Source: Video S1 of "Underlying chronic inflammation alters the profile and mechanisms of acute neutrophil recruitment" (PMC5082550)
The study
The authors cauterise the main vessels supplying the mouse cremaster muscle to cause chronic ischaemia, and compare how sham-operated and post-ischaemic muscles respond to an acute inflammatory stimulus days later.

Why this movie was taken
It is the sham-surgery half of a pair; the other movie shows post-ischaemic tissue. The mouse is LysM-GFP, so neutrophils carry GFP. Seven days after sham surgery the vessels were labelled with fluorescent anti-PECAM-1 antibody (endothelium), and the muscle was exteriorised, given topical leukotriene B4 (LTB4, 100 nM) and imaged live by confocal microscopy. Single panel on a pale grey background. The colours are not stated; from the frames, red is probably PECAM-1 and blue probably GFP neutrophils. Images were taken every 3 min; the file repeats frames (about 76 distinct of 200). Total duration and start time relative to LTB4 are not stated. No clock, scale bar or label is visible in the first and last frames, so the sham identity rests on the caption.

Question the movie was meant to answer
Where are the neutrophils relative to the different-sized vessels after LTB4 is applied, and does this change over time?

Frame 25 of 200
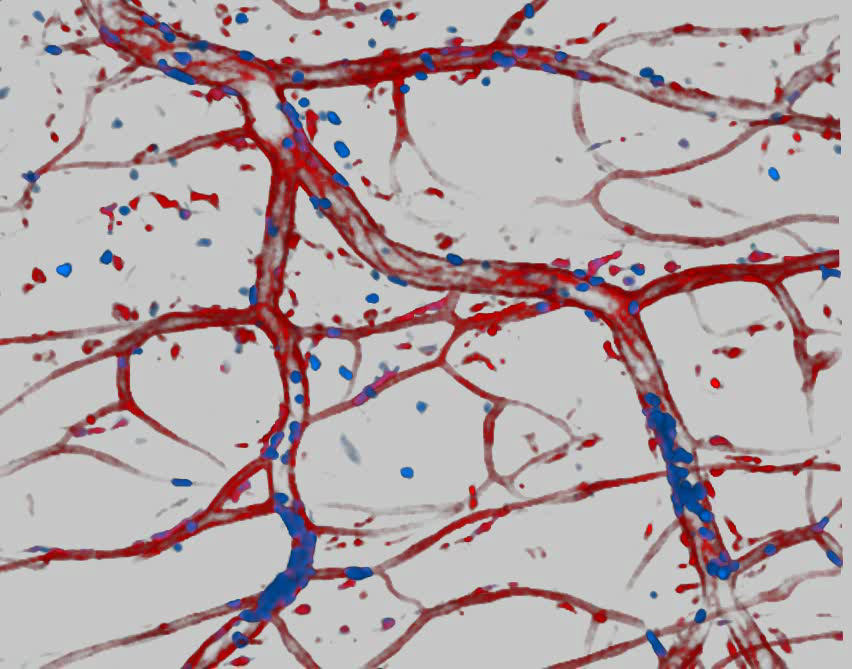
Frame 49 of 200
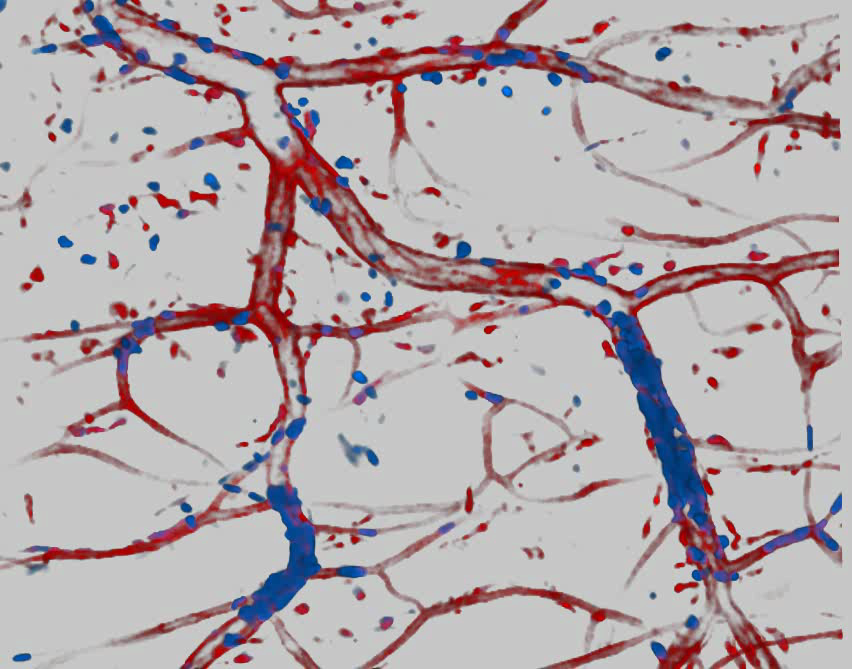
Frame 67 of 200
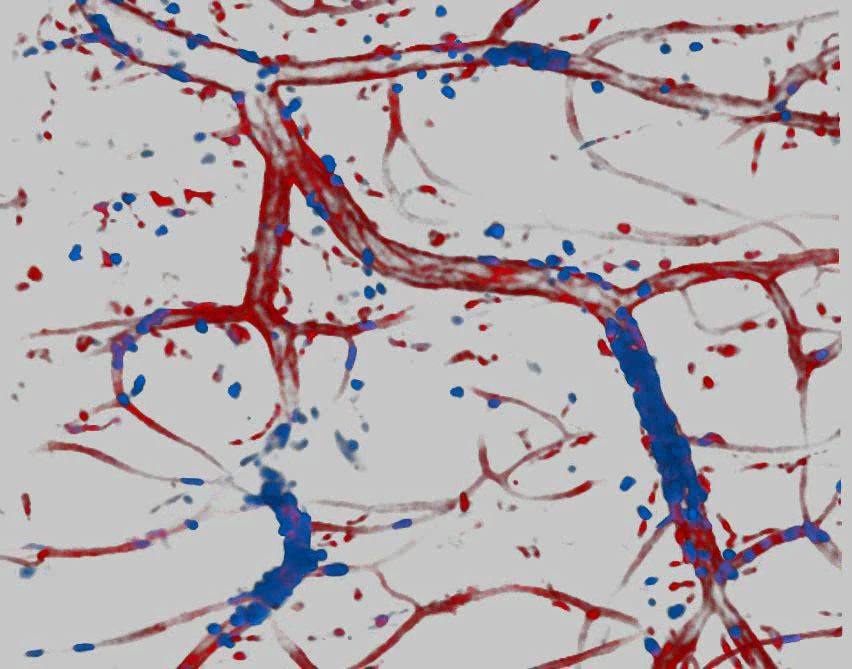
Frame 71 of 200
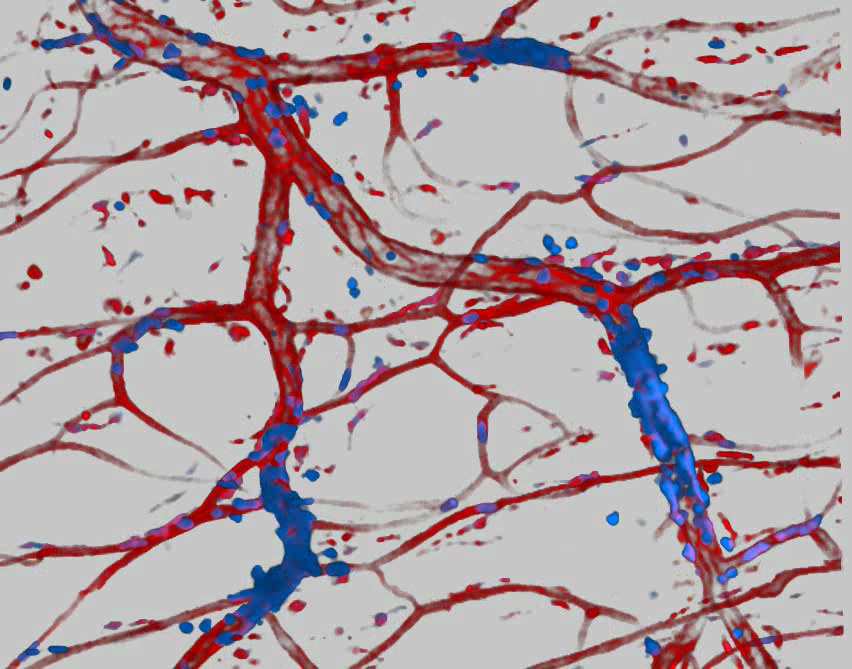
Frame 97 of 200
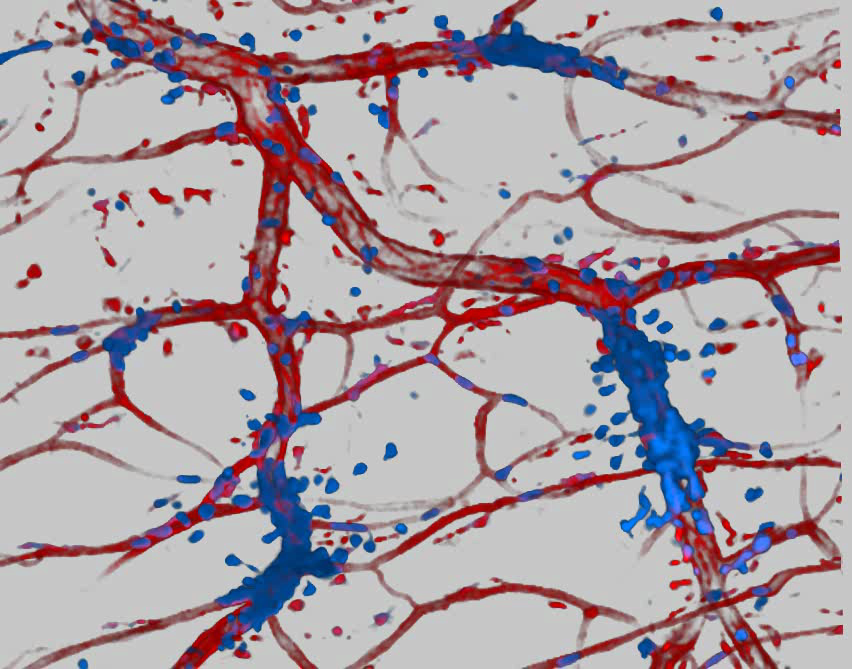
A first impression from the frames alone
Neutrophil capture switches at a branch point between two continuous wide vessels. Seen: the descending trunk packs with neutrophils up to the branch point, and the edge of the mass stops there by frames 49-67. The diagonal trunk opens into the same junction and is at least as wide, yet it holds only scattered cells to the end, through the recruitment and emigration phases and at several imaged depths. Known: arterioles normally capture few neutrophils, and adhesion differs between venules. Inference: width, LTB4 exposure and blood supply are similar over this short distance, so vessel identity, wall shear or a local endothelial or perivascular state probably sets the border. The other two masses also lie at bends or branch points, so flow geometry is a real candidate. If both vessels are venules, the boundary is unexplained. If the diagonal one is an arteriole, a direct arteriole-to-packed-vessel junction would itself need explaining.

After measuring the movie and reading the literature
Neutrophil pile-up stops where two venules join
In one mouse muscle, white blood cells packed a small vein up to the point where another vein joins it, and for about an hour the equally wide vessel beyond stayed almost empty; the cause was not tested.

The cause of this border cannot be tested here: there are no flow data, no stains for vessel or mast-cell identity, and no z-stack. What can be checked is the pattern, at one junction in one animal.

The pattern is real. After LTB4, neutrophils fill the descending trunk but not the wide diagonal trunk that continues from it. With tissue drift removed, blue covers 96% of the descending lumen and 5% of the diagonal at frame 93, and three colour rules agree. Cells outside the vessels follow suit at frame 120, 35% against 2% of the flanks.

The edge moves. It climbs from y=411 to y=314 between frames 28 and 51, lies within 36 px of the junction in 20 of the next 23 time points (about 66 min; within 44 px in all 23), then falls back at frame 139 as the trunk empties. The first reader's "to the end" is wrong. The frames cited for the edge, 49-67, were also weak evidence, because the junction was partly outside the imaged volume; the border is confirmed by its presence after frame 71.

Several measurements limit the claim. The right branch at the same junction is about as wide as the packed trunk and stays mostly bare. Of three masses, only this one was seen to advance and hold; the left edge wanders and the top one was already in place when first resolved. The post-ischaemic movie has a packed side venule and a sparse trunk, but a gradual change between them.

Both vessels look venular: the diagonal is not dimmer in PECAM-1, and the authors say arterioles label more weakly. The premise of equal blood supply is doubtful, since two vessels of 42 and 39 px appear to drain into a diagonal of 42-56 px. Higher flow there is inference, and wall shear need not rise at the junction itself, where the diagonal is widest. Flow together with ordinary venular segmentation is my preferred account, but only narrowly. Local patches of wall are nearly as likely, because mast-cell-rich segments of cremaster venules are known to concentrate neutrophil exit.

Figure 2C is a still of this field and arrows the packed vessel as a postcapillary venule beside the bare diagonal; neither the text read nor Figure S1 goes further. Segmental capture, geometry-dependent arrest and exit hotspots are known. What remains is one mass that advances to a confluence and is held there for an hour: a new case of a known kind, of modest interest.

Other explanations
1. Local endothelial or perivascular patch (for example mast-cell-rich wall segments, presented chemokine, ICAM-1), about 40% as the main cause. For: PMC9672103 shows in mouse cremaster that intense neutrophil exit coincides with mast-cell-rich venular segments while others are devoid; here there are three discrete patches in continuous vessels and a bare right branch. Against: nothing was stained here; that paper saw exit hotspots after TNF, not luminal packing after LTB4; a patch does not require a moving front. It may act together with flow.

2. Arteriole joined to a venule, about 3%. Against: with this labelling arterioles are weaker, and the diagonal is not dimmer (red-green 28-82 against 13-59). No smooth-muscle stain exists.

3. Overlap in projection only, about 3%. Against: wall strands run from one vessel into the other. The z-stack is not available.

4. Uneven LTB4, about 3%. Against: topical delivery and an abrupt step. Not measurable.

5. Depth clipping, drift or display threshold, about 1% for the border itself. Clipping hides the junction in frames ~20-70, but the border survives its return, drift correction and three colour rules.

6. Stasis in the packed trunk: a possible contributor, untested.

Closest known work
Nearest opened: PMC9672103 (passages). Same: mouse cremaster, neutrophil exit concentrated in some venular segments and not others, linked to mast cells. Different: TNF, exit through the wall, no packed lumen and no border at a junction in the passages read.

PMC6008471 (passages): leukocytes in inflamed pial vessels arrest preferentially after expansions; shear alone does not predict sites. Same: geometry shapes capture. Different: brain, expansions.

PMC5438556 (passages): ACKR1 marks postcapillary and small collecting venules, is absent from veins, and is generally uniform within venules; adhesion is confined to ACKR1+ vessels. Same: segmental restriction. Different: no border between connected venules.

PMC6456621 (passages): extravasation hotspots in LysM-GFP mice. Different: single exit points.

PMC10503216 (listed; not opened): ICAM-2 and diapedesis hotspots.

What is left as new: one packed luminal mass whose edge advances to a venular confluence and stays there for about an hour. None of the 10 searches, which cover open titles and abstracts only, returned that.

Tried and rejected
Depth clipping as the whole explanation: rejected. Colour threshold: rejected. Tissue drift: real, up to 18 px, but edge and contrast survive correction; my first edge table and flank values were uncorrected. Arteriole identity: unlikely from label and branching. Width as the cause: rejected, the left vessel's bare part is 27-31 px against 32 px in its packed part, and the right branch matches the descending trunk. Fixed, permanent border: rejected. Branch points as a general rule: not supported, 1 of 3 masses shows advance and hold, and side branches are too frequent for coincidence to mean much. Sharp border in S2: not found. Not runnable: flow, staining, z-stack.

